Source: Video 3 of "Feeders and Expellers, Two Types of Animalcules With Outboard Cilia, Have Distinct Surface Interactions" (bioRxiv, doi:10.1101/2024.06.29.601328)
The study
The authors study how small swimmers driven by cilia interact with solid surfaces. They film the rotifer Brachionus plicatilis (strain 5010/4), a multicellular animal about 210 µm long and 90 µm wide with cilia at its front end, and compare its motion with fluid-mechanical models.

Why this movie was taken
It belongs to the part on how rotifers move near a surface over longer times and distances. It is a single-panel, low-magnification, greyscale view of several live animals, apparently brightfield, with no fluorescent marker and no stated treatment. The paper describes a dilute suspension between two coverslips 4 mm apart, viewed from below on an inverted microscope; tracks were analysed near the top surface. That this movie has exactly this set-up is likely but not stated. Animals away from the focal plane look blurred. There are 150 frames, about 0.2 s apart, with a printed clock running from 0.0 to 29.8 s. Scale bar 1 mm.

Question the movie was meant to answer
How do individual rotifers move near a surface over about 30 s, and does the behaviour of any one animal change during that time?

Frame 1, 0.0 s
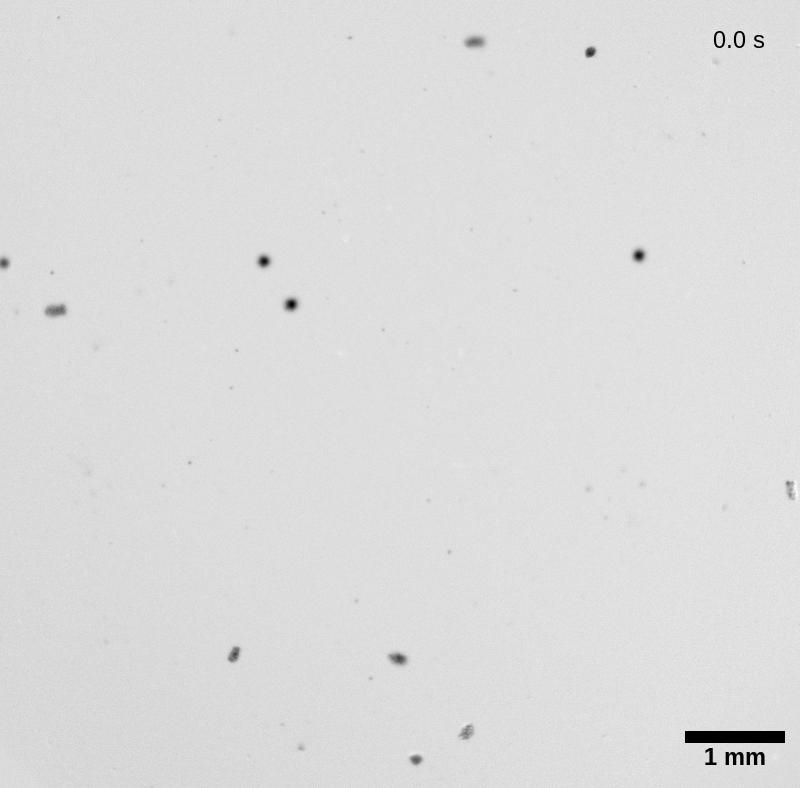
Each dark body is a whole rotifer, *Brachionus plicatilis*, an animal of roughly a thousand cells that swims and feeds with one organ, the ciliated corona at its head. Coordinated beating there drives water backward, pulling the animal forward while drawing food toward the mouth. The muscles, foot and nervous system can change its posture or heading, or let it attach. Because thrust is concentrated at the front, a nearby wall can alter the flow around the corona and turn the body. The experiment asks whether individuals glide along the surface, stay held against it or leave, and whether one animal switches between these states.

About a dozen animals are spread far apart, mostly several body lengths, so encounters should be rare. Roughly half show an elongated outline near the expected 210 µm, so they lie roughly parallel to the image plane. The others are compact, dark spots about one body width across, as expected for rotifers seen end-on, with light crossing their full length. Those are probably pointing toward or away from the surface, although detached eggs or contracted animals could look similar. Differences in sharpness suggest several depths. Cilia are unresolved, and one frame cannot show who is swimming.

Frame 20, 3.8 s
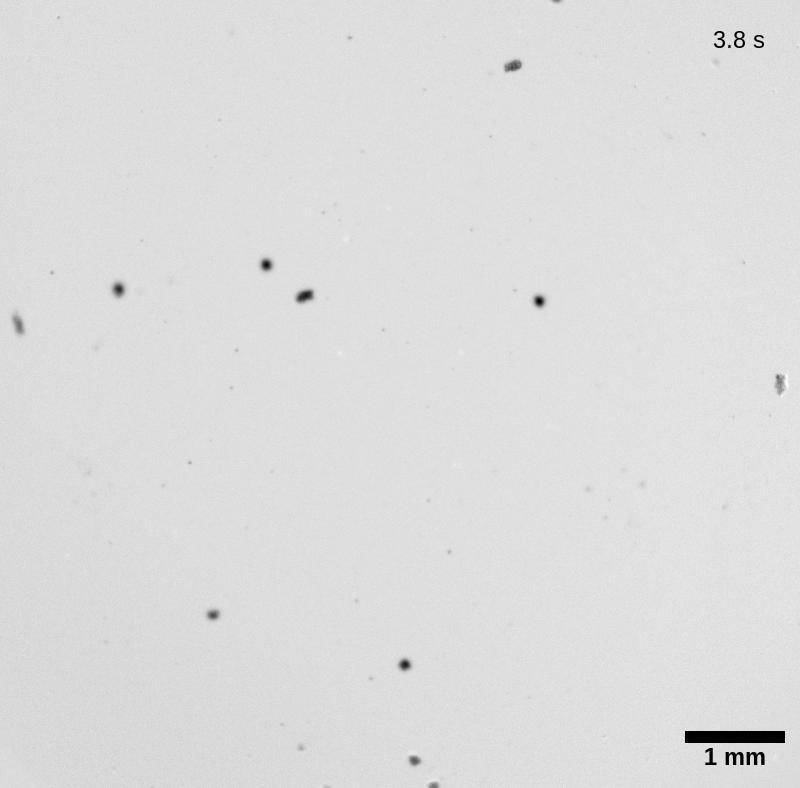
Individual rotifers switch within seconds between travelling along their body axis and standing almost in place, so these are states rather than two kinds of animal. The isolated animal on the right, end-on at 0 s, tips into profile by 0.6 s, travels about 1.1 mm at up to roughly 0.45 mm/s, then slows as it turns end-on again by 3.8 s. Two others, near the left edge and in the lower centre, go from profile to end-on and nearly stop. In the central pair, one stays end-on while its neighbour holds until about 3.0 s, then tips over and starts to leave.

This rules out eggs for the spots that changed shape. Probably the corona keeps pulling, but in an upright animal it pushes toward a surface instead of along it, and a tilt frees it. Attachment by the foot could also hold an animal, but the compact one near the bottom edge is not fixed: it slides slowly round a loop about 0.1 mm across. In the study's close-up of another rotifer, an end-on body spins about its long axis while drifting in a similar arc. The rotifer near the right edge stays in profile and glides steadily at about 0.3 mm/s.

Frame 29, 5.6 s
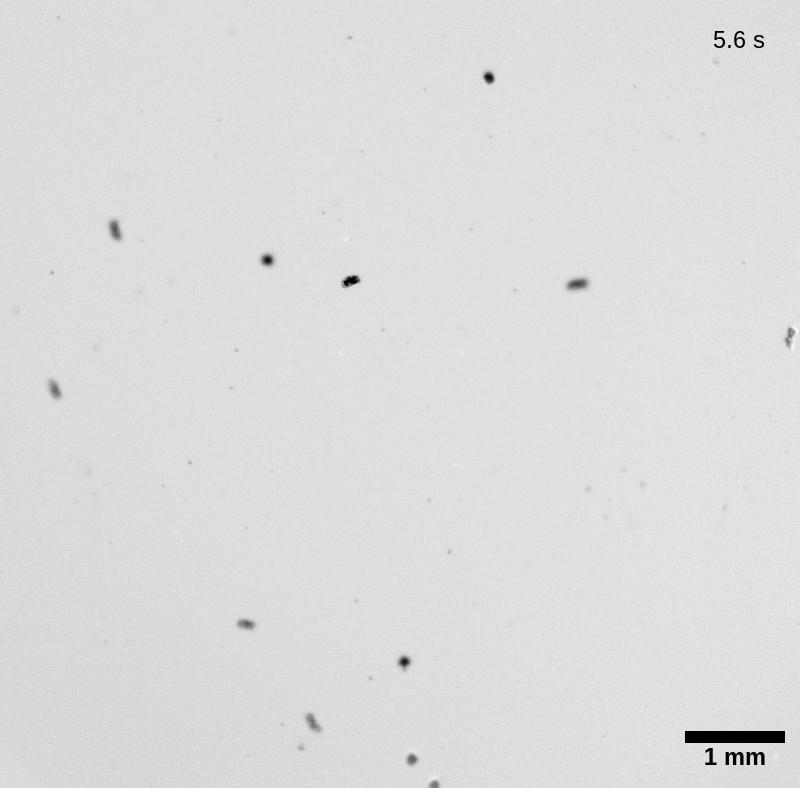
Upright holding is often brief, and individual rotifers enter and leave it independently. The isolated animal on the right stays end-on and nearly still until about 4.4 s. It then creeps sideways while still compact, and is in full profile by 5.6 s, covering the last 0.2 mm at about 0.5 mm/s. The left animal resumes travel the same way by 4.4 s, and the lower-left one by 4.8 s. The top animal does the reverse, slowing as it foreshortens and stopping by about 5.2 s.

None of these touches a neighbour, so collisions are not the trigger. Probably the corona never stops beating, and body tilt sets how much of its thrust acts along the surface. The right animal blurs as it leaves, so some end-on phases may instead be swimming through depth. The end-on central and lower-centre animals barely shift, which fits true holding, by thrust against a surface or by the foot. The right-edge animal still glides at about 0.3 mm/s.

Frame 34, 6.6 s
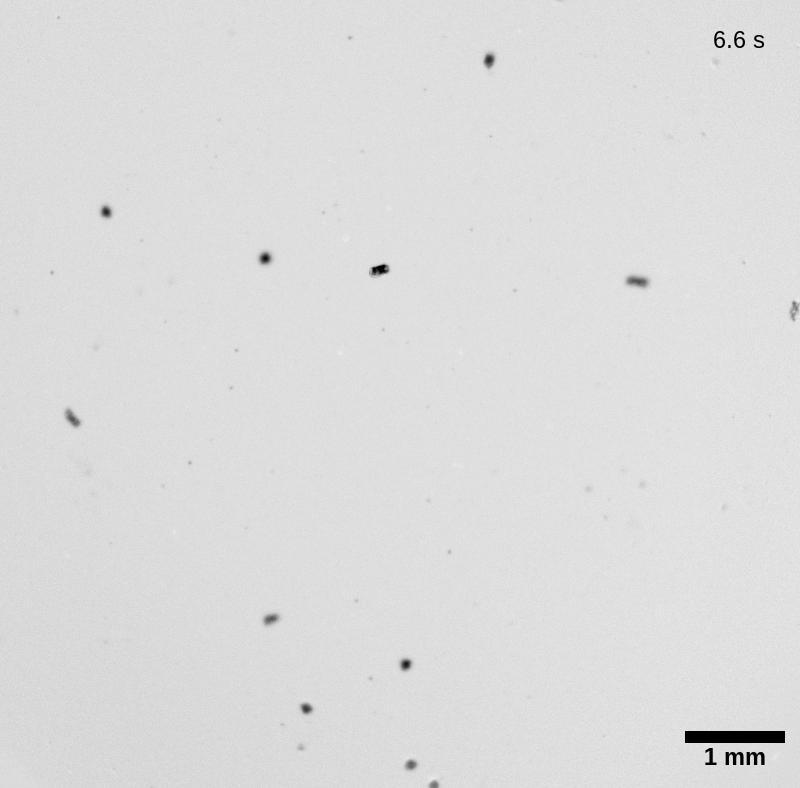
Rotifers keep entering and leaving the end-on state one by one, and braking comes with the body turn. The upper-left animal and the one left of the lower-centre holder each foreshorten from profile to compact, and both have almost stopped by about 6.2 s, before they are fully end-on. The top animal does the opposite: it creeps about 0.18 mm while still compact and is slightly longer by 6.6 s, so it is probably only part-way tilted. This fits steady ciliary thrust being redirected by tilt, though a change in beating cannot be excluded.

Free travel also varies in speed. The isolated animal on the right stays in profile along a gently curving path at about 0.6 mm/s, out of focus. The freed member of the central pair and the right-edge glider, both sharp, keep to about 0.3 mm/s. If the focal plane lies near the surface, wall drag may slow these two, but the blurred left-edge animal is about as slow, so individual differences or out-of-plane tilt may contribute. The central and lower-centre holders barely shift.

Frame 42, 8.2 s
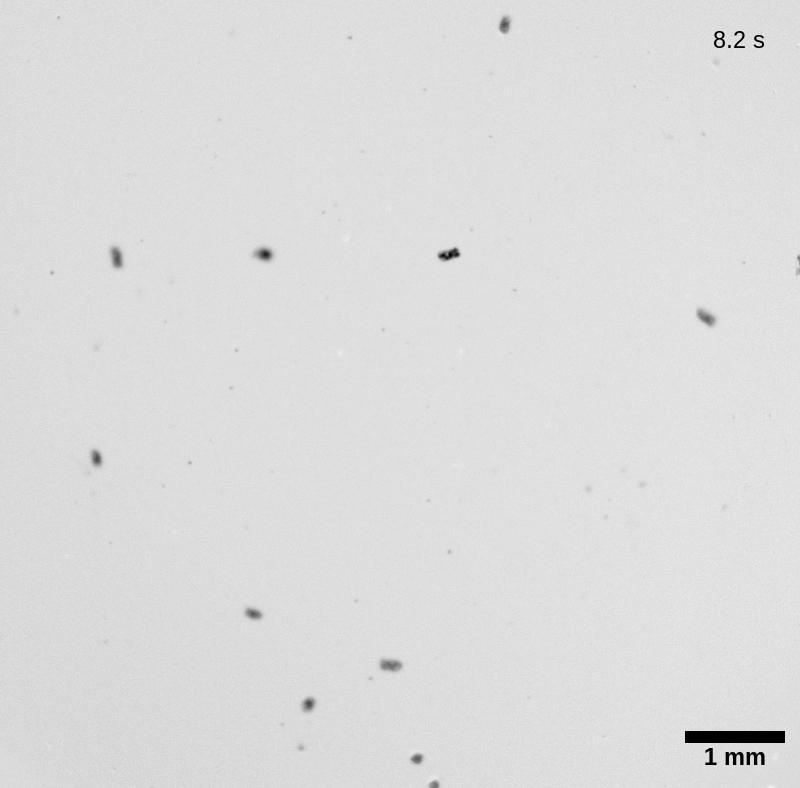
Two of the three long-term holders are letting go, so the nearly fixed end-on state is also reversible and lasts from under a second to about 8 s or more. The lower-centre rotifer stays upright, drifting only slightly, until 7.6 s. By 8.0 s it lies in profile and has left at roughly 0.35 mm/s. The central one, end-on since the start, only begins to tip at 8.0–8.2 s and has barely travelled. The third, near the bottom edge, has also been compact since the start and is still circling slowly without leaving. The upper-left animal tips at 7.2–7.4 s and reaches about 0.4 mm/s, almost opposite to its arrival. Another at lower left is end-on for only about 0.6 s, then swims back roughly the way it came, so a hold can turn an animal round.

Every exit again begins with tilt. Release without contact suggests either small fluctuations destabilising an upright body or active bending or foot release.

The freed central-pair rotifer speeds up from about 0.35 to 0.5 mm/s while staying sharp, matching the blurred right-hand animal. This weakens my suggestion that wall drag explains their speed difference.

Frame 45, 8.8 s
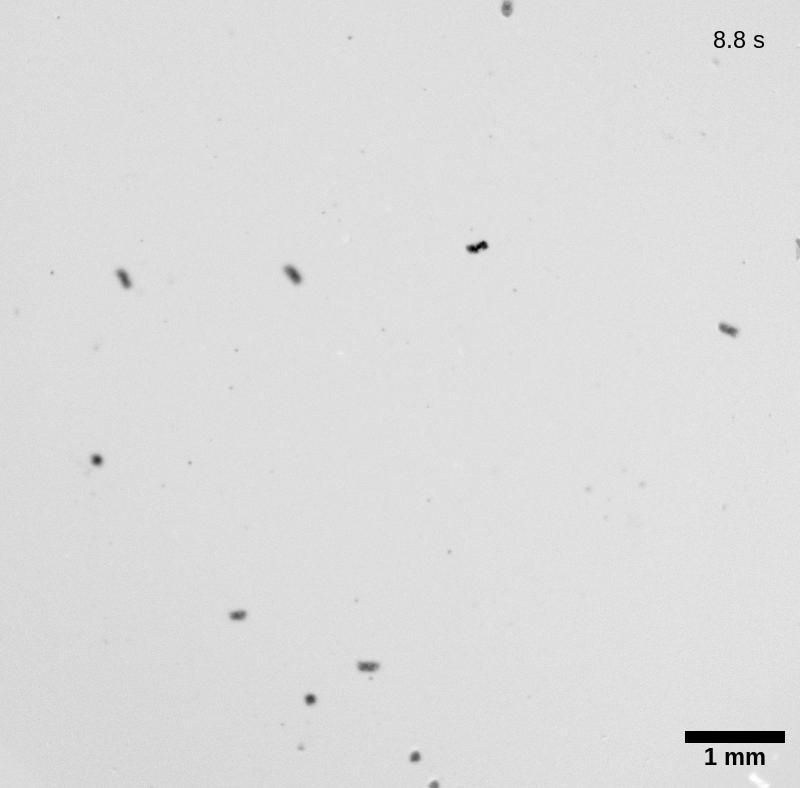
The former central holder is now swimming freely, so its hold of about 8 s ended without a slow restart. It moves at about 0.6 mm/s within the first 0.2 s of this interval and keeps that pace as it becomes fully elongated. At this size and speed viscosity dominates over inertia, so speed follows thrust almost at once. The quick start suggests the corona was already beating and tilt simply redirected its pull. Its axis and path swing together by tens of degrees, probably because thrust across the corona is uneven or the body bends. Any effect of a wall is uncertain because this animal is blurred, so its depth is unknown.

The rotifer at mid-left turns end-on by about 8.6 s and barely shifts. The one below the lower-left swimmer shows that a tilt need not end in release: already upright, it had begun to tip and creep, about 0.1 mm in all, but rights itself and nearly stops again by 8.8 s. That return suggests the upright state resists small tilts. Their neighbours keep swimming, so changes of state continue independently, with no contact needed. The sharp former neighbour of the central holder keeps about 0.5 mm/s.

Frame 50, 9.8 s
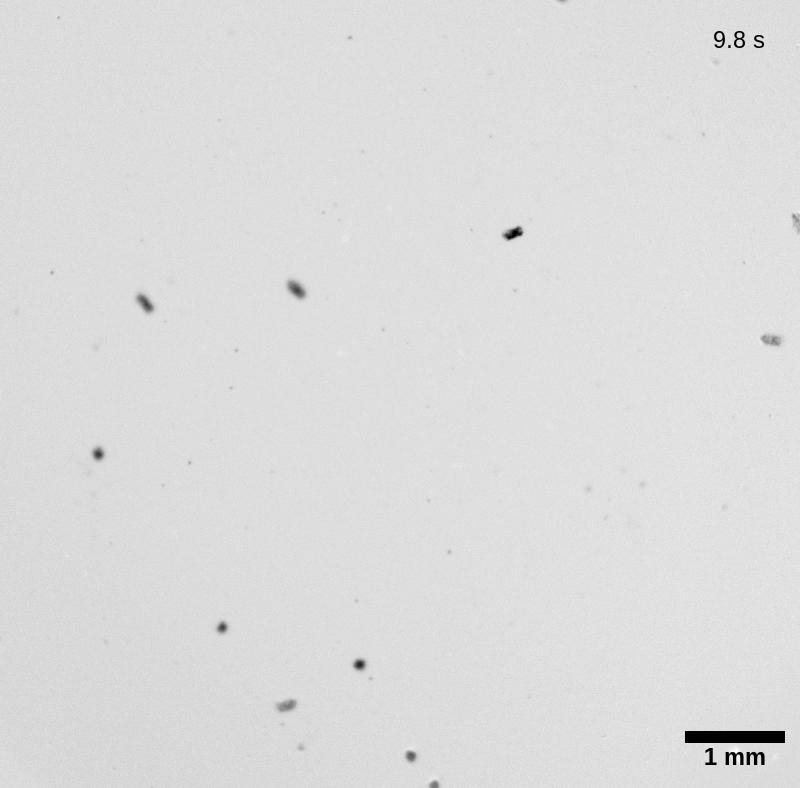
Tilt still accounts for most stops, but it no longer explains every change of speed. The lower-centre swimmer flips from profile to end-on between 9.0 and 9.2 s and stops at once. The lower-left one foreshortens gradually yet keeps about 0.25 mm/s until 9.6 s, then almost stops. The rotifer below it, upright since about 6.4 s apart from its aborted tilt, tips out by 9.4 s and leaves at about 0.35 mm/s. The mid-left one stays end-on, drifting about 0.06 mm.

Two animals behave differently. The former central holder, free for less than a second, advances until 9.0 s, looks bent, slips back slightly, and then nearly stalls while its axis swings, though it remains clearly elongated. One individual has therefore gone from an upright hold to fast swimming to a stretched-out stall in under 2 s. Muscular bending, foot contact or altered ciliary beating could do this. Its sharp former neighbour slows from about 0.45 to 0.3 mm/s in profile, whereas the blurred right-hand swimmer keeps about 0.45. Thrust or wall drag therefore probably varies too, so my steady-thrust picture was too simple.

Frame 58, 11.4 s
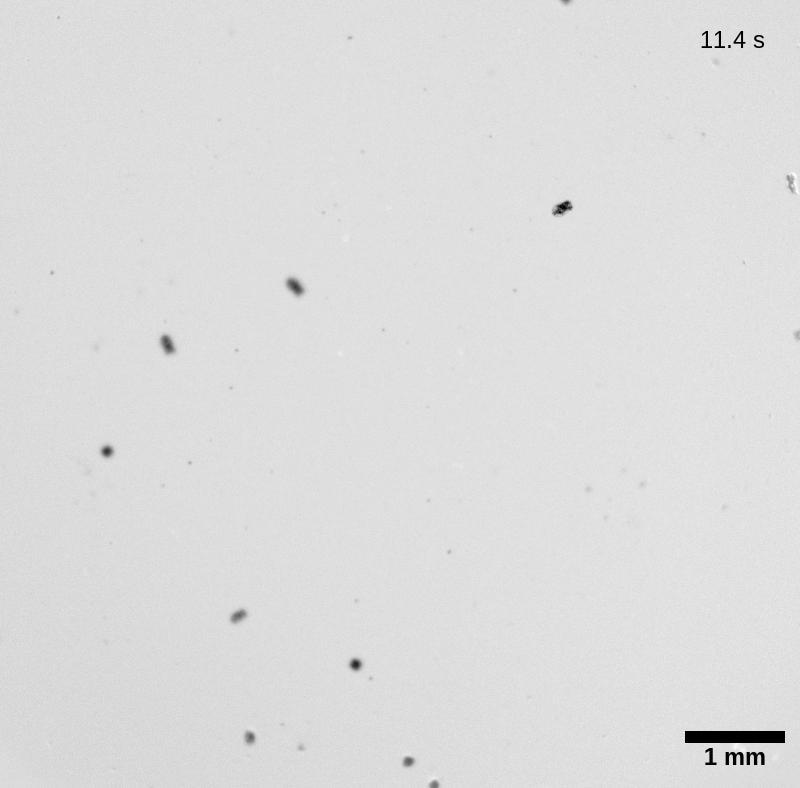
Rotifers near the surface can be held in two ways, and tilt explains only one. The stalled animal right of the upper-left swimmer shifts just about 0.03 mm in 1.6 s while staying elongated, so its stop is sustained and does not require an upright body. Foot attachment, sticking to the glass or weakened ciliary beating could each cause this, and its cilia are unresolved.

The upright route still works in both directions. The lower-left rotifer stays end-on until 10.6 s, tips at 10.8 s and leaves at about 0.3 mm/s. The one below it curves, slows from about 0.4 to 0.2 mm/s and, as it foreshortens, almost stops by 11.2–11.4 s. The lower-centre animal stays upright and nearly fixed, but the mid-left one drifts about 0.09 mm while end-on. That drift suggests it is probably not anchored.

The sharp central swimmer now keeps a steady 0.35 mm/s, so its earlier slowing did not lead to capture.

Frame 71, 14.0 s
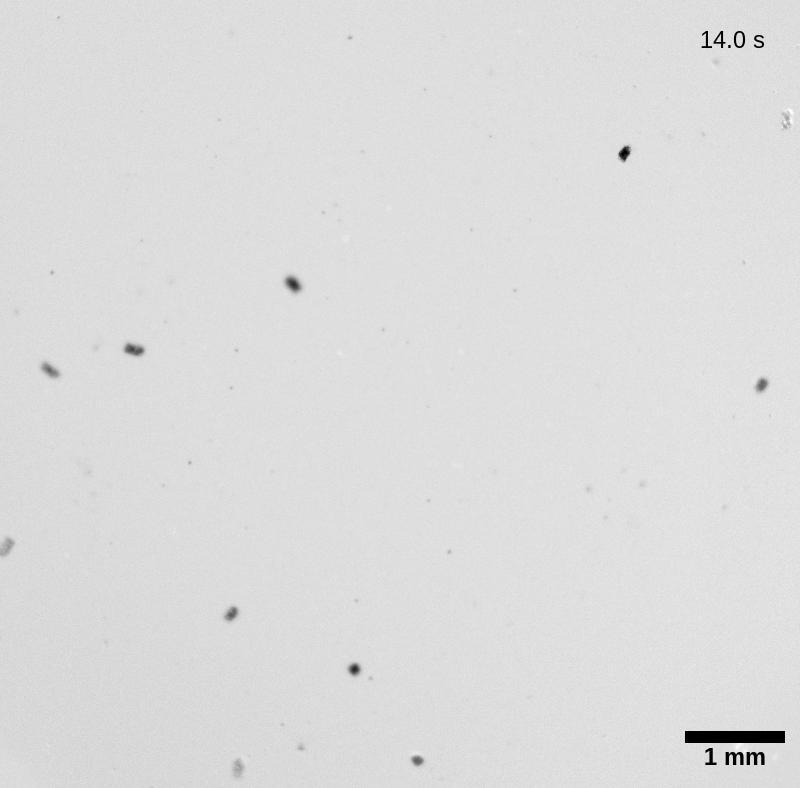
Upright holding often turns these rotifers round rather than only pausing them. The lower-left animal travels at about 0.27 mm/s, goes end-on between 12.2 and 12.8 s, then tips back into profile and leaves almost opposite to its arrival. The swimmer above the mid-left animal is end-on over the same period and leaves turned by about 130°. The mid-left animal, upright for about 3 s, tips out by 12.2 s, also nearly reversing, and curves away at 0.5 mm/s. Of the 13 holds so far with both headings visible, about ten changed direction by more than 120°, more than the third expected if exits were random. Perhaps the body keeps pitching past upright and falls back the way it came; spinning about its axis while upright would instead scramble the exit. The one near the bottom, upright for about 2 s, is an exception: it leaves blurred by 13.6 s along its old heading.

The elongated stalled animal shifts only about 0.03 mm, and the lower-centre holder stays upright, both for roughly 5 s so far. The sharp swimmer slows from 0.35 to 0.25 mm/s as it foreshortens, as expected if it is pitching out of plane, but it is not yet held.

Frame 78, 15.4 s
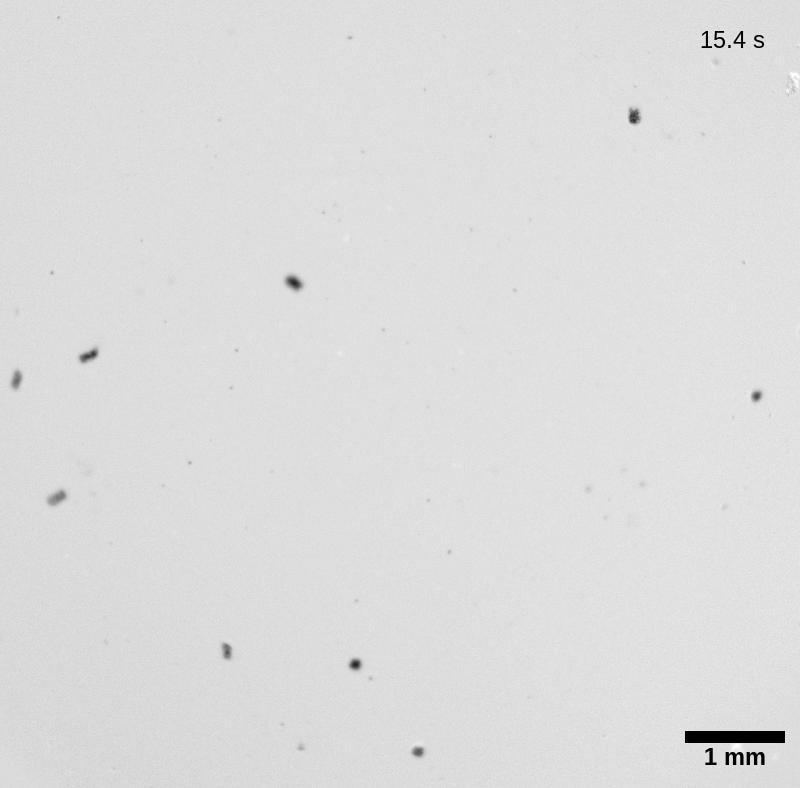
Swimming rotifers can also reverse much of their heading without going upright. The one near the left edge turns through about 100° in 1.4 s while staying elongated, dipping from 0.45 to about 0.2 mm/s mid-turn and recovering to about 0.3 mm/s. The animal to its right and the lower-left one also curve, less sharply, at about 0.3 mm/s, so the upright hold is only one of two ways direction is lost. Uneven thrust across the corona or a bent body probably produces these turns. The blurred animal entering from the left turns the opposite way at about 0.5 mm/s, so there is no single turning sense.

The upright route persists: the rotifer near the right edge foreshortens, slows and is held end-on from about 14.8 s. The lower-centre holder, upright for over 6 s, drifts about 0.05 mm. The compact animal below it has been upright since the movie began, over 15 s, and has slid round about three slow loops of roughly 0.1 mm, about 5 s each. That argues strongly against anchoring and probably reflects a slightly tilted body spinning about its axis under continued beating. The elongated stalled animal still barely moves, though its axis swings slightly. The sharp swimmer keeps about 0.28 mm/s, so its foreshortening has not led to capture.

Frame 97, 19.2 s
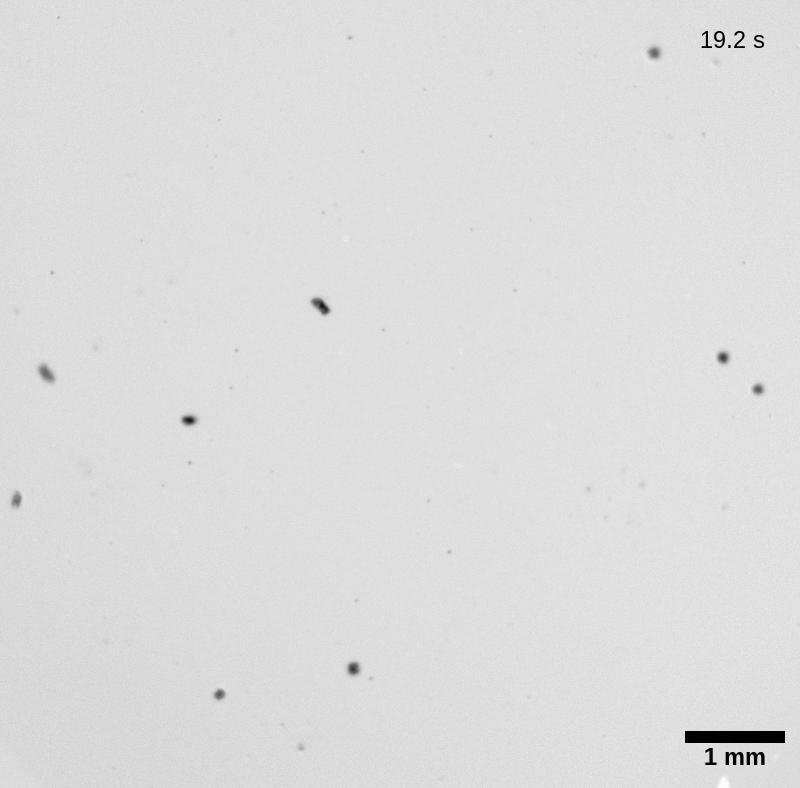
The rotifer's stretched-out stall also proves reversible. The animal right of the upper-left swimmer, nearly fixed for about 9 s, starts after 18.0 s and reaches about 0.35 mm/s along its body axis. Its outline becomes slimmer and slightly longer, so it was probably partly pitched. My earlier split into two kinds of hold may therefore be too sharp, though foot release or restored beating could also free it.

The longest upright hold also ends. The animal near the bottom edge, compact and circling since the start, tips at 15.6 s and swims out of view at about 0.35–0.4 mm/s, so more than 15 s upright did not disable its swimming. The lower-centre holder remains after 10 s.

New captures follow the upright route. One animal enters blurred at the right edge at about 0.5 mm/s, sharpens, and is end-on and still by 18.0 s, probably on reaching the surface. It stops about 0.45 mm from an upright neighbour, which is not dislodged, so any flow between them is weak. The sharp swimmer, now at upper right, finally stops by 18.6 s. The mid-left animal slows, is briefly upright, then leaves nearly opposite to its arrival.

